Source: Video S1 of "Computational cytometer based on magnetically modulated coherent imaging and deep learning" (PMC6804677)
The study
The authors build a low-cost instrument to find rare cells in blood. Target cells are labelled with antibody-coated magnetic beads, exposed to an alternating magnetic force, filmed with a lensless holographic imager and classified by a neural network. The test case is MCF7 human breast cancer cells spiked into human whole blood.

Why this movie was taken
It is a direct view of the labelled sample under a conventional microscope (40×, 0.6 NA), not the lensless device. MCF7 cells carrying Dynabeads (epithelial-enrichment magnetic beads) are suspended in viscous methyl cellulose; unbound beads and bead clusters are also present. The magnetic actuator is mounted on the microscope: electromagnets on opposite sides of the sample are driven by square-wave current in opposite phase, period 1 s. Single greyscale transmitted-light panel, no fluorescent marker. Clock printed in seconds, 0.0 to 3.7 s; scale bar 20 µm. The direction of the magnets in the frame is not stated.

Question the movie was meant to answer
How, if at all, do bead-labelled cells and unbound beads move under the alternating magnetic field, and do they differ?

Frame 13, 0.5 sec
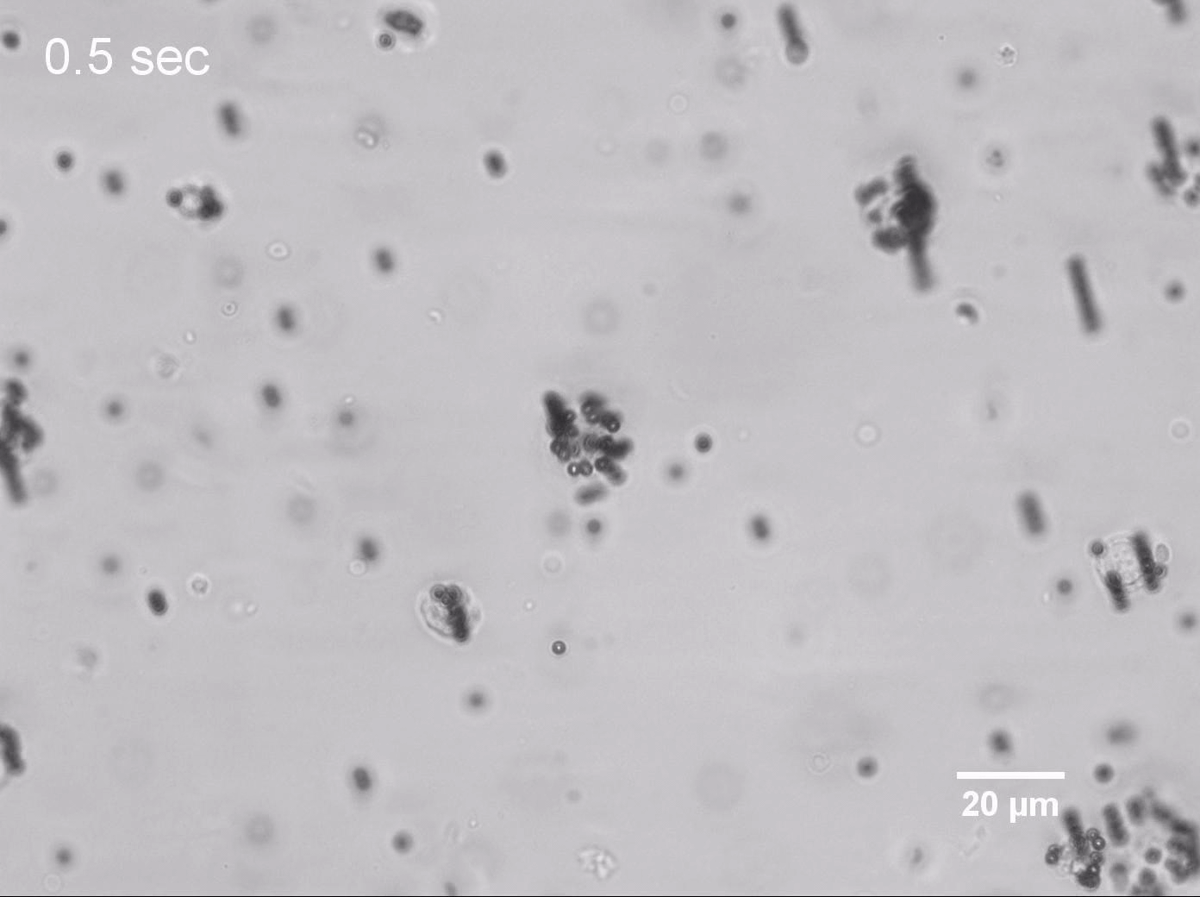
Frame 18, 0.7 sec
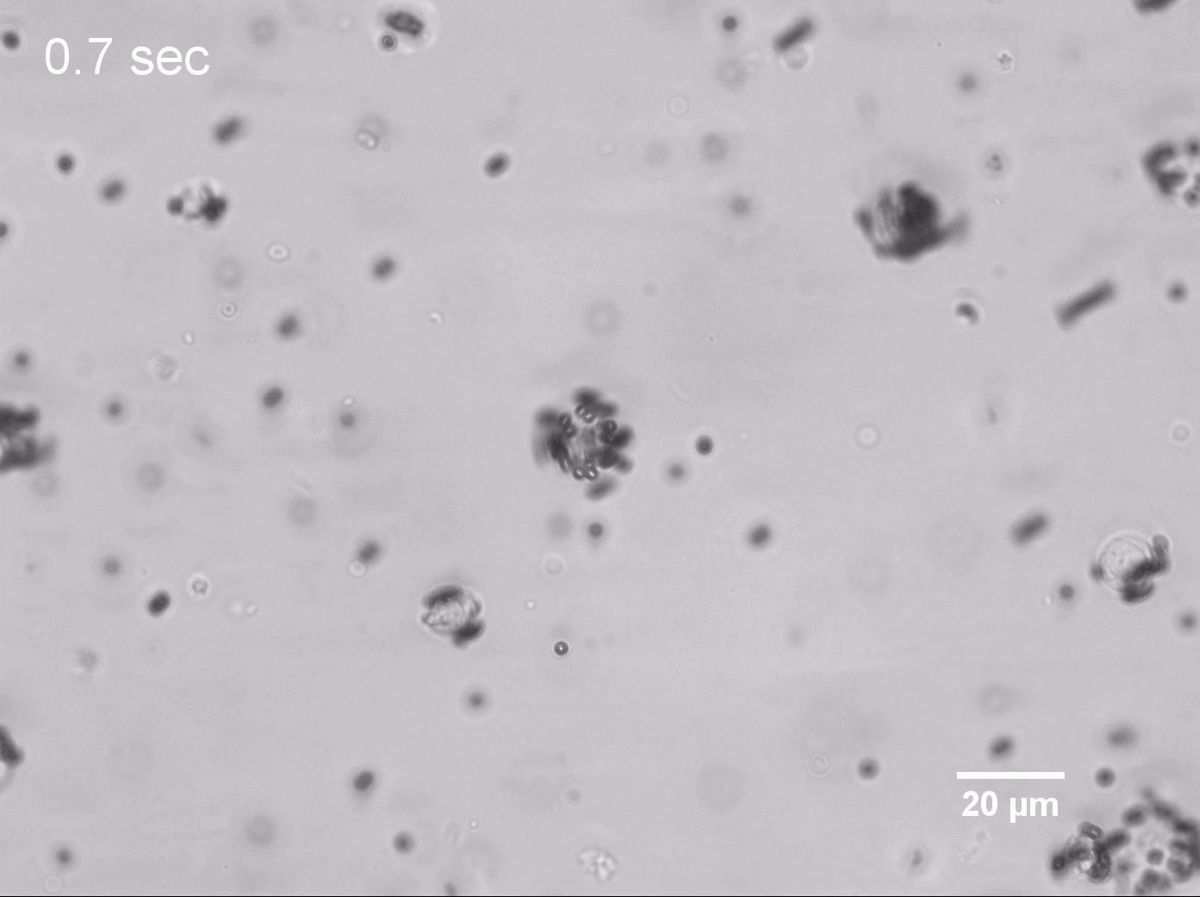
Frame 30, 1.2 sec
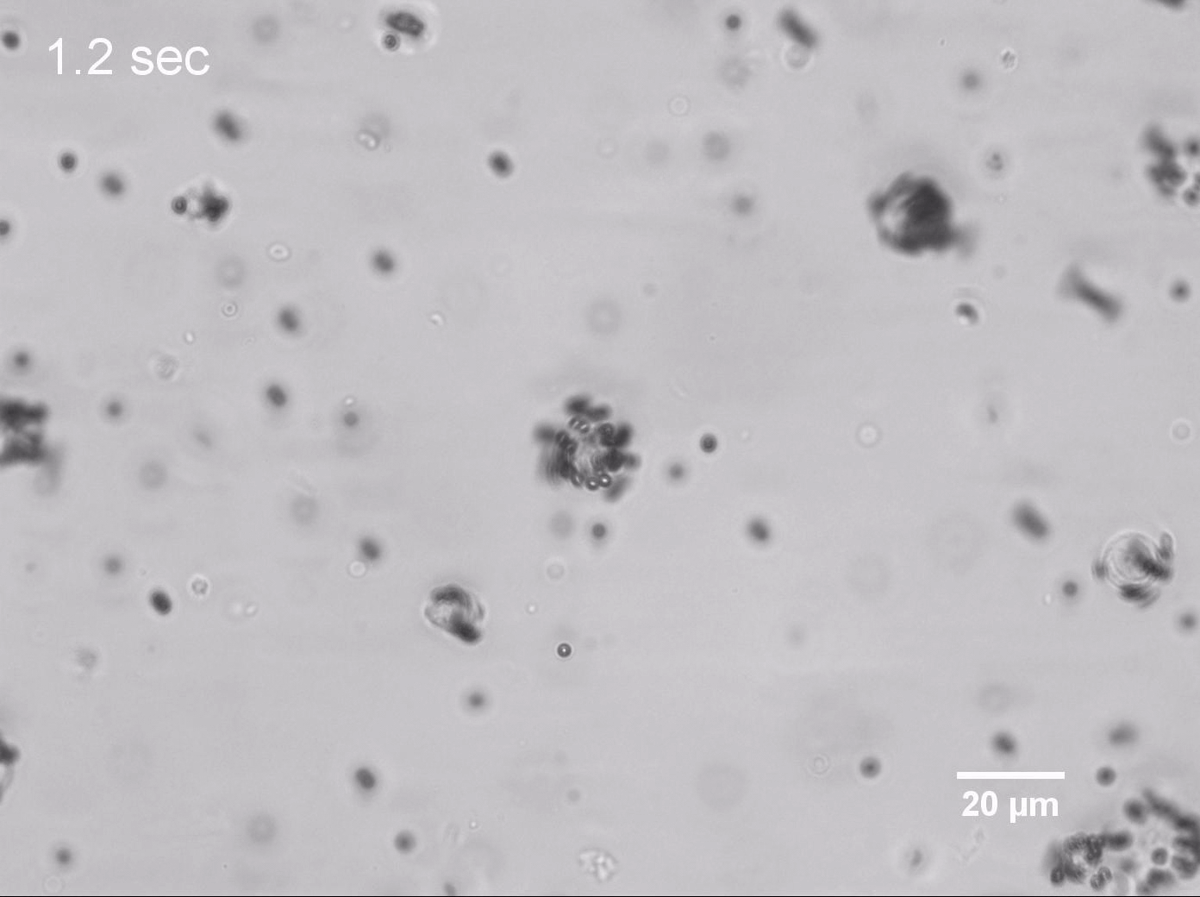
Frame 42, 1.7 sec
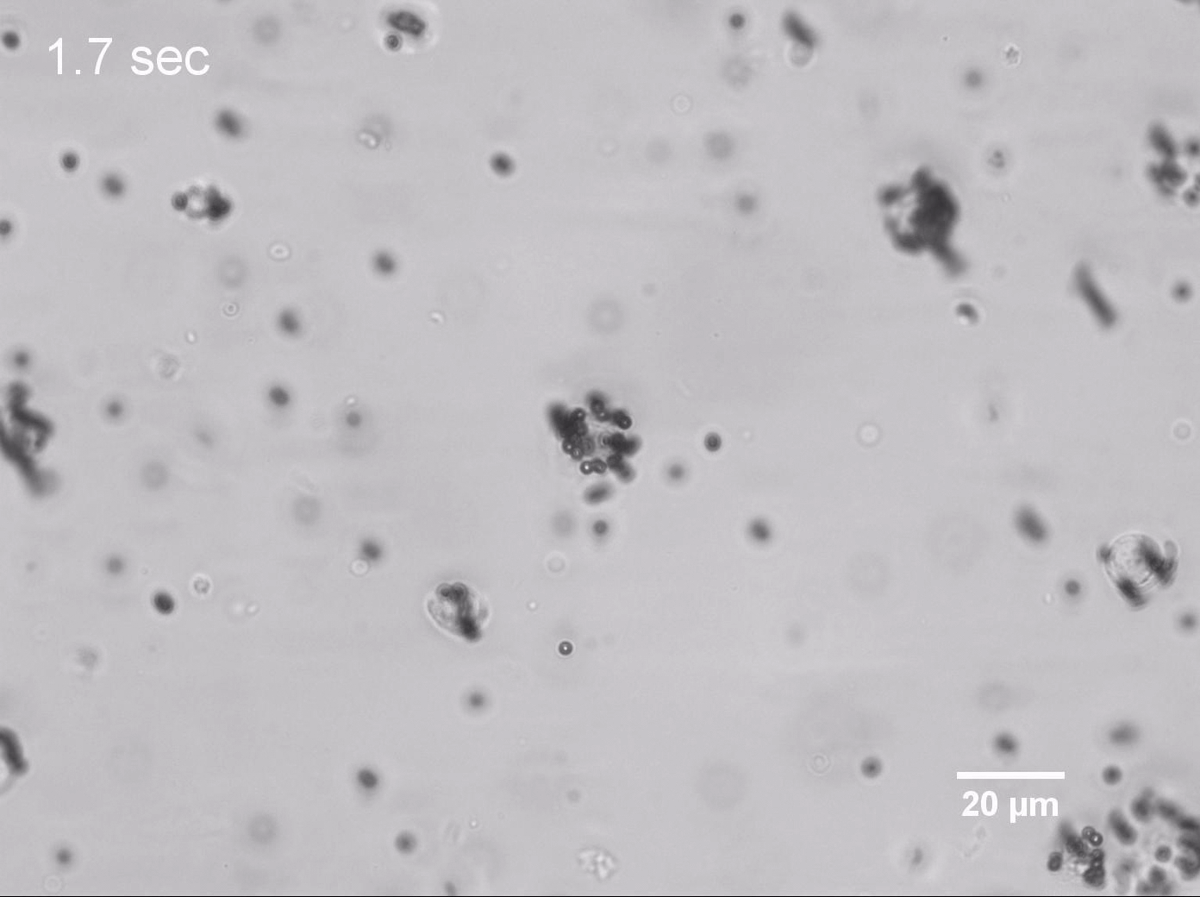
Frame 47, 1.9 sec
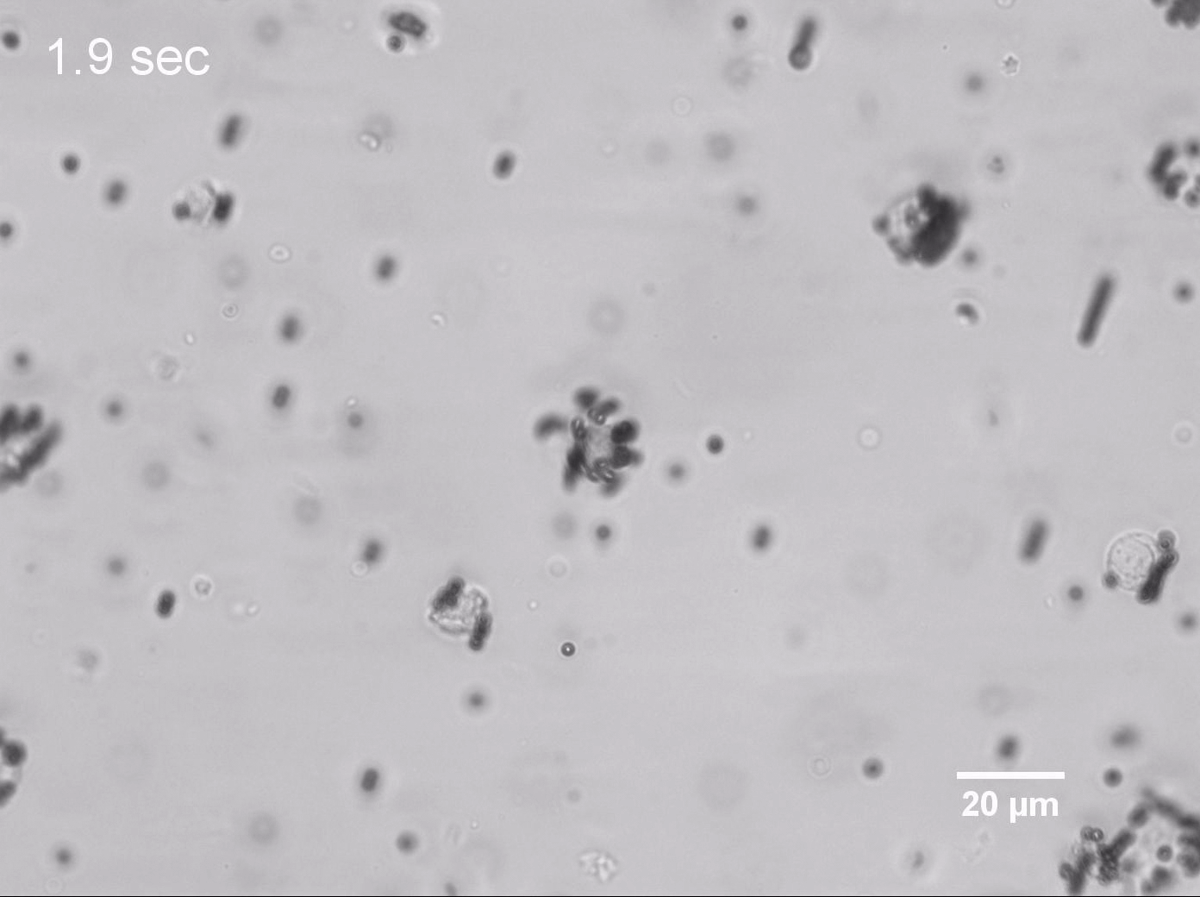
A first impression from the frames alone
The cell's bead tail breaks in the fast turn and rejoins, losing more of its end each cycle. Seen: in the first cycle the whole tail swings round and projects on the other side (frames 21-26). In the second cycle a lone bead-sized spot stays behind across clear medium (about frames 46-56). In the third a larger, pair-sized piece stays behind (about frames 69-81), tilting with the free rods. The projection on that side goes from a clear tail to a stub to nothing, yet the tail looks whole again whenever the chain returns to its first orientation (frames 59-64 and 84-85). Known: rotated magnetic chains break when viscous drag exceeds dipolar attraction. Inference: the body drags the chain root round while the end stays behind, so the cell acts as a reversible dock. The growing loss is not explained by a fixed periodic drive; link slippage, a changed root angle or altered local field could cause it. Bead load, and hence the cell's motion signature, would then vary within a cycle.

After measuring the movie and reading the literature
Bead tail on one cell breaks and rejoins
On one cancer cell, a string of magnetic beads stays whole during the first sweep of the magnets, drops a bead-sized piece in the second and a pair-sized piece in the third, and picks the piece up again each time the field turns back.

One cancer cell in this movie carries magnetic beads mostly on one side, with a short tail of beads projecting. The first reader said that the tail breaks when the field turns, rejoins when it turns back, and loses more each cycle. The pixels confirm breaking and rejoining, on one cell, in two of three sweeps.

In the first sweep the tail goes round with the cell. In the second, a bead-sized spot is left behind at frames 47-54. In the third, a piece 2.3 times as dark is left at frames 69-81. The third-cycle gap is 20-24 pixels wide at frames 69-78 and as clear as background. The second-cycle gap is only 7-9 pixels, with a faint saddle. Both times the piece merges again and the tail regains its size.

The obvious doubt is an independent bead that the tail merely covers. Against it, the strip is empty in the first sweep, nothing is left after merging, and the second-cycle position is blank in the third. A chain bending out of focus is unlikely but needs refocusing, which these files do not allow.

The cause is untested. The pair turns with the free rod nearby, and the tail is hooked just before it separates (frame 66). This fits beads held by the field that follow it locally while the large cell lags. But two free rods took the same sweeps without visible breakage, and a second tail-bearing cell at the left edge kept its tail whole.

The first reader held that a fixed drive does not explain the growing loss. The response of two free rods was not fixed: they swung 151, 153, 162 and 149, 161, 165 degrees, and their largest turn between images rose after the first cycle, from 65 to 96 and 58 to 114. Against this, that turn did not rise again in the third cycle, and two small objects showed no growth in displacement. Three sweeps cannot establish a trend.

The second movie is too coarse; it shows one bead cluster joining, with no break. Neighbouring cells' chains in the corner seem to bridge and part each cycle, depth unresolved.

The paper describes rolling cells and swinging chains. Its Fig. 3p shows this very cell, but only in the first, unbroken sweep. The supplement notes that clusters form dynamically. Break-up of magnetic chains in turning fields is established; what is left as new is break and recapture at a cell. A longer recording with varied drive would decide whether it matters.

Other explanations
1. Independent free bead or pair overlapped by the tail. Test: empty strip before, residue after. Against it: strip empty in cycle 1, nothing left after merging, cycle 2 location blank in cycle 3, cell darkness falls when the piece appears. About 5%.
2. Unbroken chain bending out of focus. Deciding test (z-stack or refocusing) cannot be run. Against it: the cycle 3 gap is at the noise floor over 20-24 px in five distinct images, while defocused beads elsewhere stay visible. The 7-9 px cycle 2 gap is weaker, with a faint saddle of 5-12. About 5%.
3. Decoding or motion-blur artefact. Against it: separate in 4 (cycle 2) and 6 (cycle 3) distinct images, including sharp near-stationary ones. About 1%.
4. Growing loss from link slippage or a changed root angle (first reader). For it: the cell with tail was shorter at frames 35-40 (116-119 px against 127-131 at frames 9-13), and free rods did not break. Cannot be separated from a changed sweep with three cycles.
5. Chance order of none, bead-size, pair-size in three sweeps. Not excluded.

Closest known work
Nearest opened: PMC6804677 (source; passages and Figs 1, 3): same movie; rotation of labelled cells, swinging chains, dynamic cluster formation. New here: break and recapture of the tail at one cell within a drive cycle.
PMC6189928 (review, opened at passages): field-induced chains of superparamagnetic beads that come apart when the field is removed, and chains rotated for mixing; same reversible links, no cell and no break during a turn in the passages read.
PMC5691125 (opened at passages): three-bead paramagnetic chain in a rotating field, torque against viscous drag; same force balance, no shedding from a cell in those passages.
PMC11020374 (opened at word hits only): drag and motion of bead chains in a gradient field; no breakage found.
PMC10333317 (opened at word hits only): microrotors in a rotating field; nothing relevant found.
PMC8224445 (abstract opening in search only): disaggregation of beads with a rotating field over magnetic patterns; different mechanism.
PMC5121419 (abstract opening only): fission and fusion of magnetic microswimmer clusters; no cell.
Chain break-up in rotating fields (Mason number) is established knowledge; I retrieved no open paper stating it and cite none.

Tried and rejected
Autocorrelation along the free rod gave no reliable bead spacing, so pieces are 'bead-sized' and 'pair-sized' by relative size and darkness, not counted. Several small objects could not be tracked, the small cluster's cycle 3 angles did not unwrap, and another object was too round for an angle. Displacement did not grow for those two small objects. Total darkness is not conserved closely enough for a bead count. The first crop of Video 2 missed the cells and was redone. The right-hand cell's two chains, which look like one in the other orientation, were not used as a repeat because rolling of the cell could explain them. Ten literature searches returned no shedding and recapture at a cell. Varying drive, viscosity or focus cannot be done with these files.

